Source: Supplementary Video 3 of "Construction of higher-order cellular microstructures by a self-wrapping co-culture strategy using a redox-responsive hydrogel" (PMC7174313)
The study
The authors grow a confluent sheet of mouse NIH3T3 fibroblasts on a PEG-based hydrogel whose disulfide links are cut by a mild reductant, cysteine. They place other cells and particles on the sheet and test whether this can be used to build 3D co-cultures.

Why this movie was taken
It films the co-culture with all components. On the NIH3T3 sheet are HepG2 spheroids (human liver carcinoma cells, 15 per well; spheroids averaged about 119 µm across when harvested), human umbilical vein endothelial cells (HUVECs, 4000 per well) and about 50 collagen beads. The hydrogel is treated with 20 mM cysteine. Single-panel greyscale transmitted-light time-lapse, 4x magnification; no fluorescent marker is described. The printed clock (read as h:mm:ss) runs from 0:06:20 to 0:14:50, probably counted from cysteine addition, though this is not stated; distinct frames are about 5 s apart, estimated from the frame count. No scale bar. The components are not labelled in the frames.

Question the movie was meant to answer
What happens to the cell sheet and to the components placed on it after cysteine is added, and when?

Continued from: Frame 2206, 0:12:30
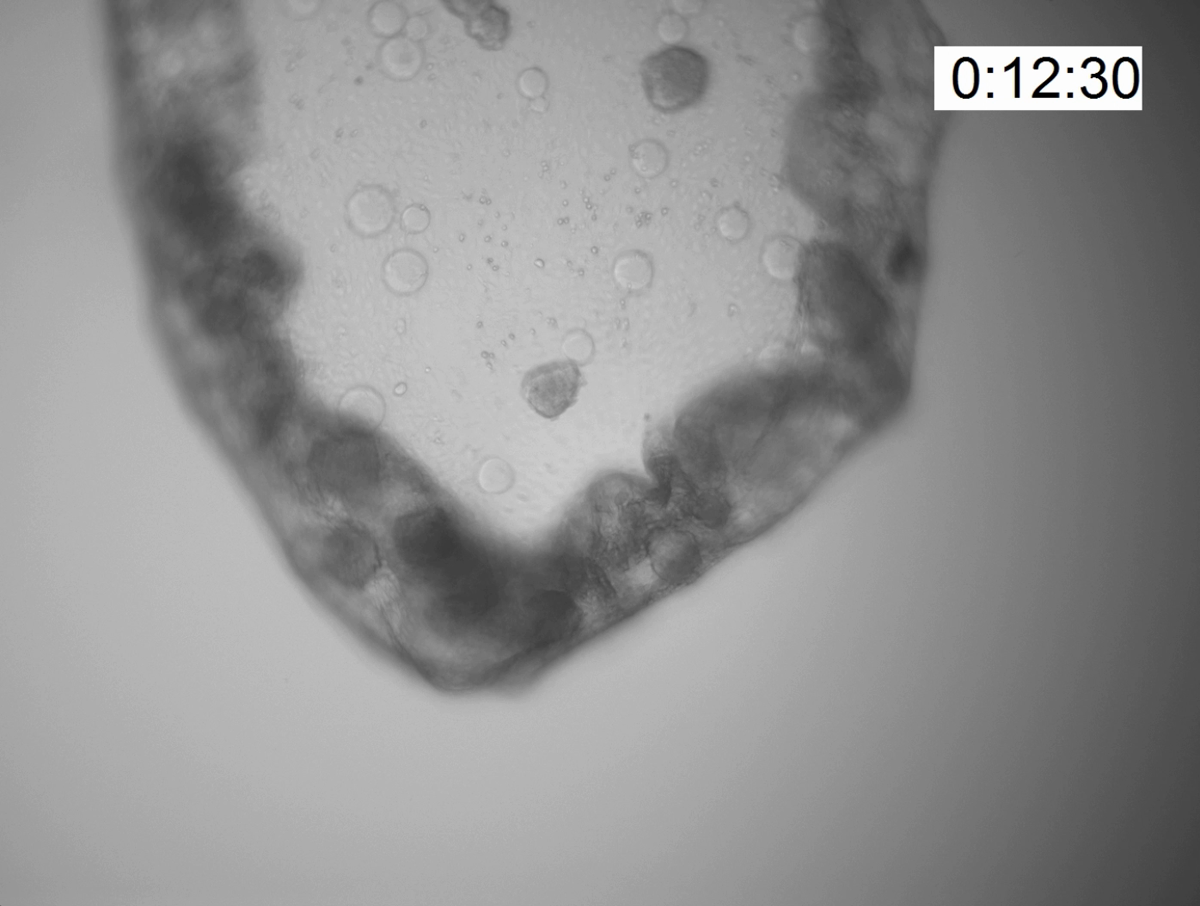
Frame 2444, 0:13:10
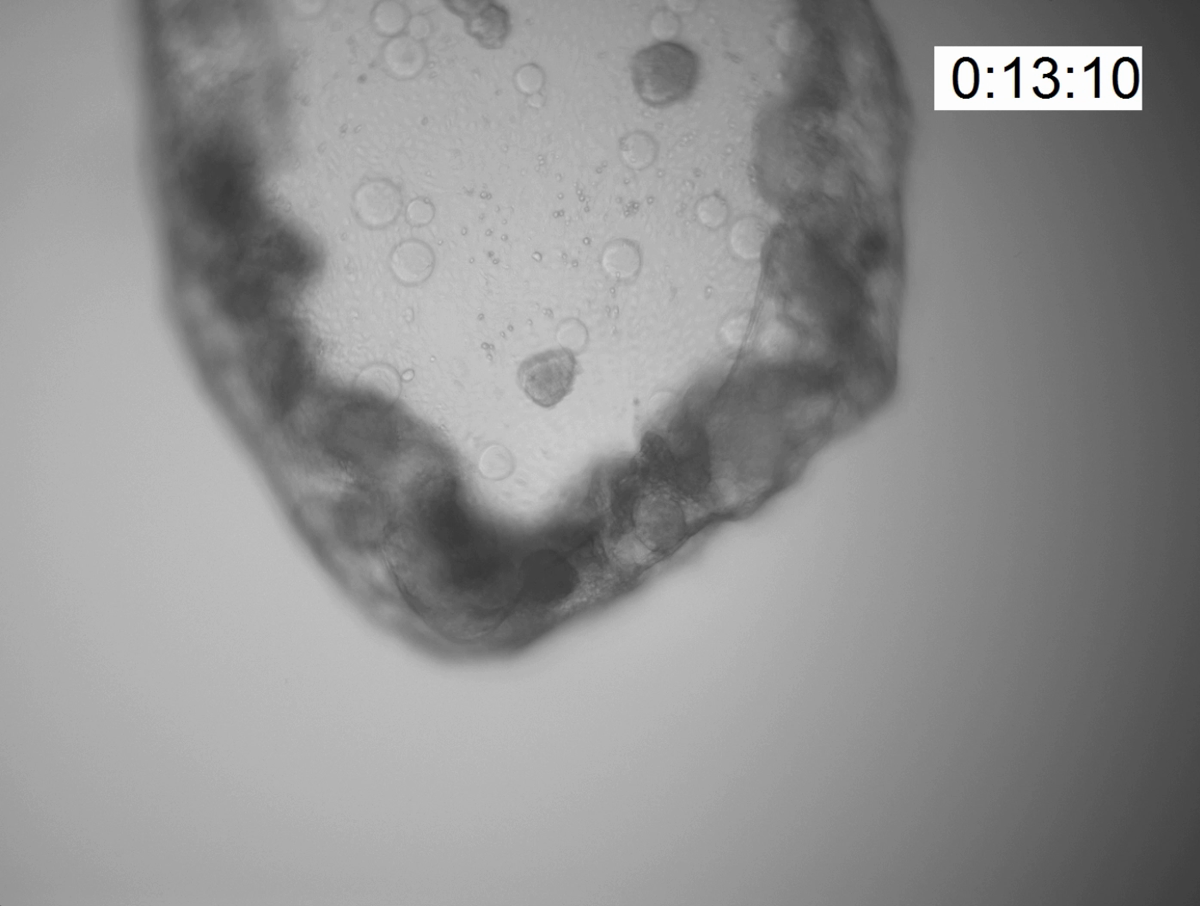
The fibroblast sheet's interior is now visibly compacting, most strongly across its width. Beads on opposite sides of the open area come about 7–8% closer in 40 s, while vertical spacings shorten by only 2–3%. The beads nearest the right fold move farthest, up to about half a spheroid diameter, and the central spheroid moves about a fifth. This strengthens the idea that tension from the freed rim is compressing a sheet on weakening support, though residual attachment probably still slows the middle.

The rim stays continuous and its lowest point rounds off as it rises by half a spheroid diameter, slightly slower than before. Its enclosed spheroids move in with it, some blurring as if the roll is lifting or turning. The lower-left bead, earlier being overtaken, now travels with the roll. At lower right, a thin curved line newly spans the corner between two folds, probably a taut crease where tension is drawing the sheet across it.

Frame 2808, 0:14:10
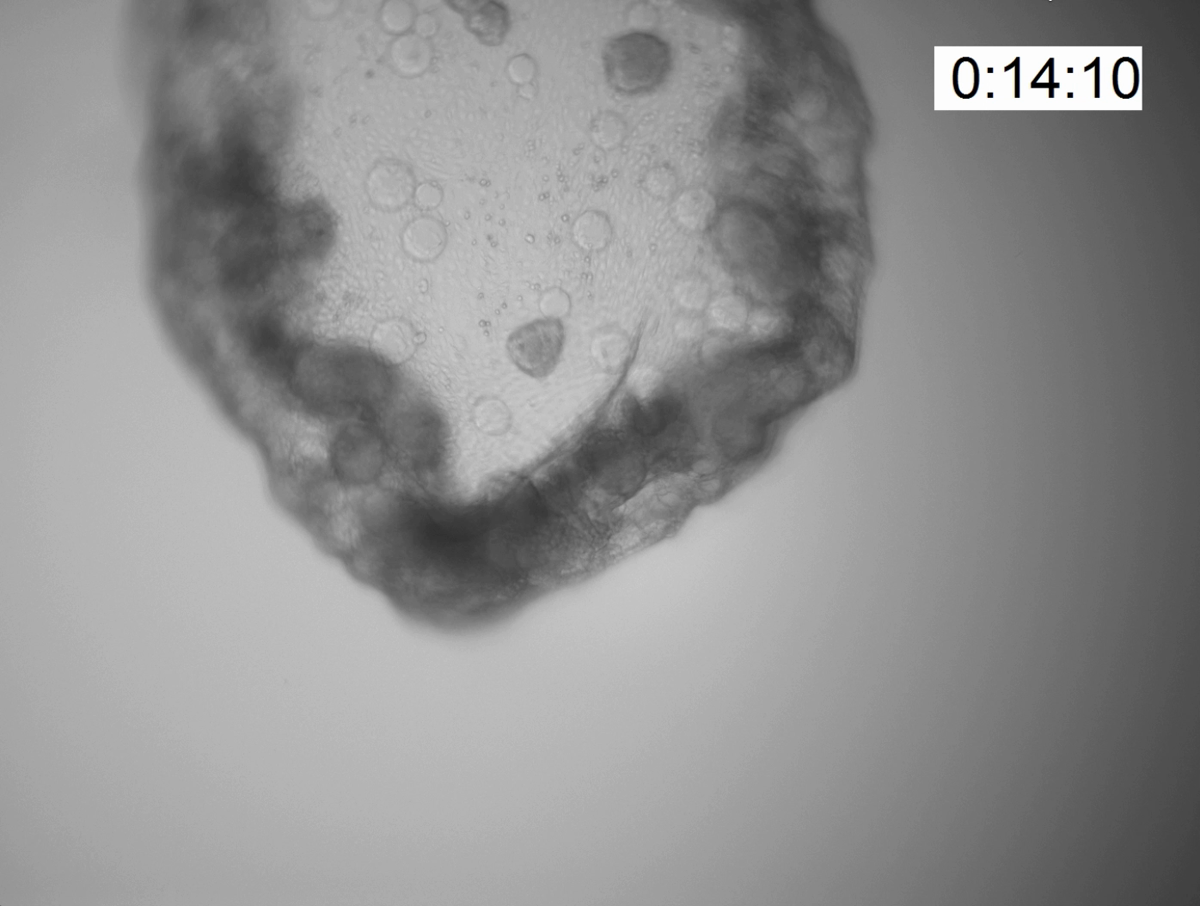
The fibroblast sheet is shifting from rim-led rolling to contraction across its whole interior. Beads on opposite sides of the open area come about 18% closer in 60 s, about one and a half times the earlier rate. Vertical spacings shorten by roughly 7–10%, so compaction remains uneven. The beads keep their size, so the tissue between them is shrinking. Most remaining gel attachment has probably weakened, letting tension stored in the sheet shorten cells still lying flat.

The rim's lowest point slows to about half a spheroid diameter per minute, and the upper left border nearly stalls while the right border keeps closing in. Its lower-right outline turns from smooth to scalloped, perhaps because shortening tissue buckles or drapes over cargo. There, a bead partly covered by the fold reappears ahead of it, so overtaking has locally reversed as the interior draws away or the fold opens slightly. The corner crease sweeps inward and sharpens into a short ridge with fine lines beside it, consistent with concentrated tension gathering the sheet.

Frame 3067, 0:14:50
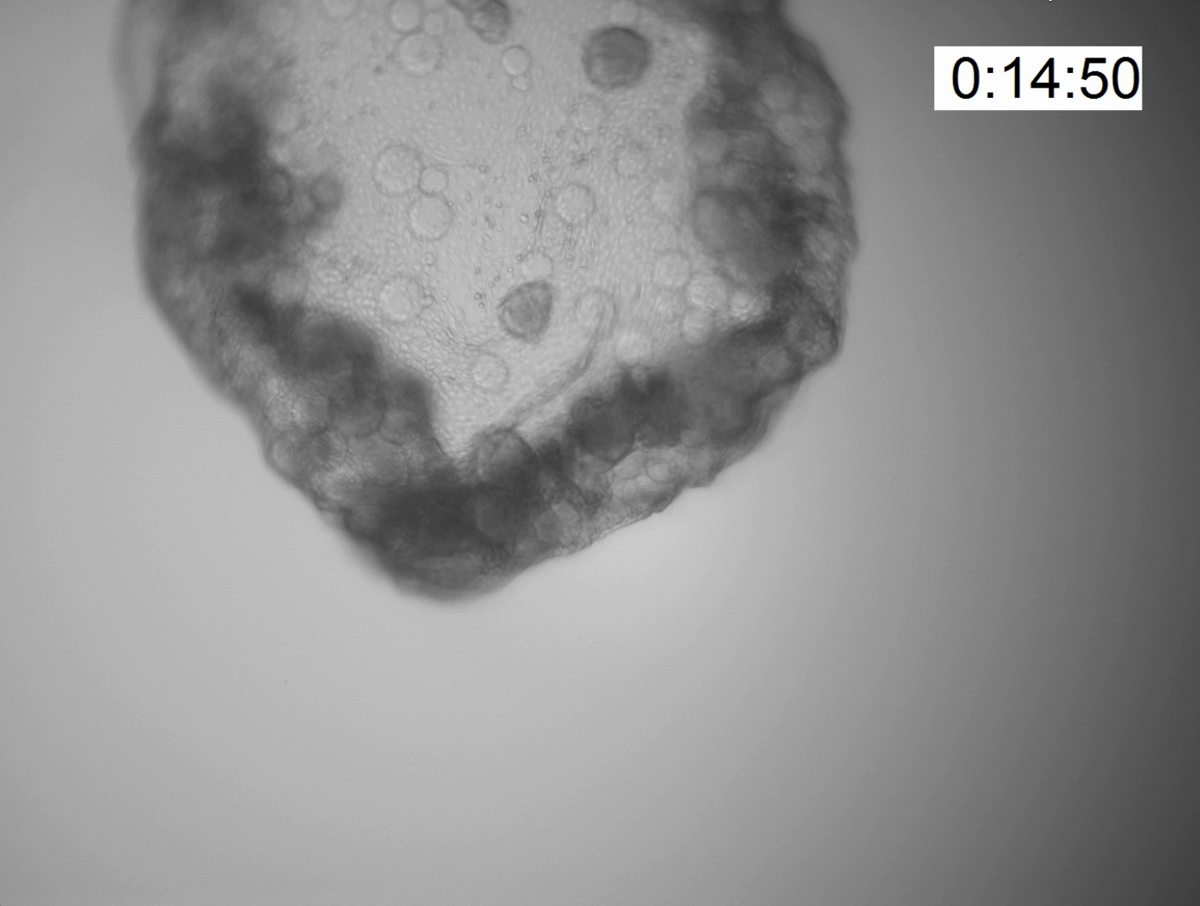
The fibroblast sheet's interior is now shortening almost equally in both directions, so contraction looks more tissue-wide. Beads come about 12–14% closer across the open area in 40 s, similar to the previous rate, while lengthwise spacings shorten by roughly 10–12%, faster than before. The central spheroid rises a little farther than the rim's lowest point, and the bead below it about one and a half times as far. The middle therefore no longer lags, as expected if most gel anchorage there is gone and stored tension shortens the cells, whose texture looks more pebbled.

The outer border shrinks less, and its upper left part bulges slightly outward. Along the inner edge, partly hidden bodies become clearer, so the roll is probably loosening locally or turning into focus. The lower-right crease broadens into a double-edged fold beside a bead, consistent with buckling under compression more than the taut line I proposed.

At the movie's end the sheet is a thick, cargo-filled rim around a floor of unfolded, still-shrinking cells, not yet a closed 3D tissue.

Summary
The fibroblast sheet behaves like a prestressed tissue. Its cells probably hold tension through actomyosin, cell–cell junctions and matrix, while the gel resists. Cysteine should cut the gel's disulfides and remove that resistance. At 0:06:20 most of the sheet lies flat, with its edge already lifting at lower left. By 0:07:30 the margin is peeling widely, and by 0:08:40 it folds over spheroids and beads, carrying enclosed cargo and overtaking cargo ahead. From about 0:10 to 0:12 its lowest point closes in at about one spheroid diameter per minute: roughly 2 µm per second if spheroids are near 119 µm, nearer 3 if the field matches the companion 4x movie. The interior yields gradually. Its width shrinks by about 1% by 0:09:50, 4% by 0:11:20 and 10% by 0:12:30, then about 30% by 0:14:10, as the rim slows to half its speed. This probably marks weakening anchorage beneath the interior. At 0:14:50 the sheet is a thick, cargo-filled rim around a shrinking floor of unfolded cells. It has not closed.

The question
The movie answers partly. The sheet clearly detaches from its margin (by 0:06:20 at one corner, widely by 0:07:30), stays continuous in view, folds over and gathers spheroids and probable collagen beads (0:07:30–0:11:20), then contracts throughout (slightly from about 0:10, strongly from 0:13:10). Passengers are enclosed or drawn together rather than left behind on the bared ground. Small specks also converge with the sheet, but similar specks appear in the paper's spheroid-only movie, so they cannot be identified as HUVECs and their fate is unresolved. Release may have begun before 0:06:20. The companion movie's clock starts at 0:00:00 on a flat sheet, which fits counting from cysteine addition but does not prove it. In that sheet the edge enters view about two minutes later. Without an untreated sheet, cysteine's role is inferred. The upper margin is out of view, and the movie ends before closure, so a finished 3D co-culture is not shown.

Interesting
Contraction is anisotropic at first. From 0:06:20 to 0:14:50, opposite interior beads come about 40–45% closer across the sheet, but lengthwise spacings shorten only about 20–25%. In the last 40 s both directions shorten almost equally, and the companion sheet loses nearly half its span in both directions. Uneven remaining attachment, perhaps beyond the field, is therefore likelier than a fixed property of the sheet. Fibroblast alignment is the alternative: NIH3T3 sheets grown on stripes shrink more along the cells, but sheets on plain substrates shrink equally (PMC13274700). Imaging actin and the whole sheet would help.

The interior shortens fastest while the rim slows. Anchorage, rather than contractility, may therefore set the timing. Moderately sure. Traction-marker beads in the gel would show when anchorage fails. What pulls is less certain: peeled NIH3T3 sheets still shrank under Rho-kinase or actin inhibitors (PMC13274700), so stored elastic strain may do much of the work. Blebbistatin before and during release, compared by speed and final size, could separate active pull from passive recoil.

The rim folds over its cargo, probably curling upward. An apical–basal tension difference, or contractile cells above a stiffer basal matrix, could bend it this way. Passenger weight is not needed for folding: in the paper's first movie (5 mM cysteine) a sheet without visible spheroids or beads also folds from its edge. Confocal side views stained for phospho-myosin and fibronectin would test both curl direction and cause.

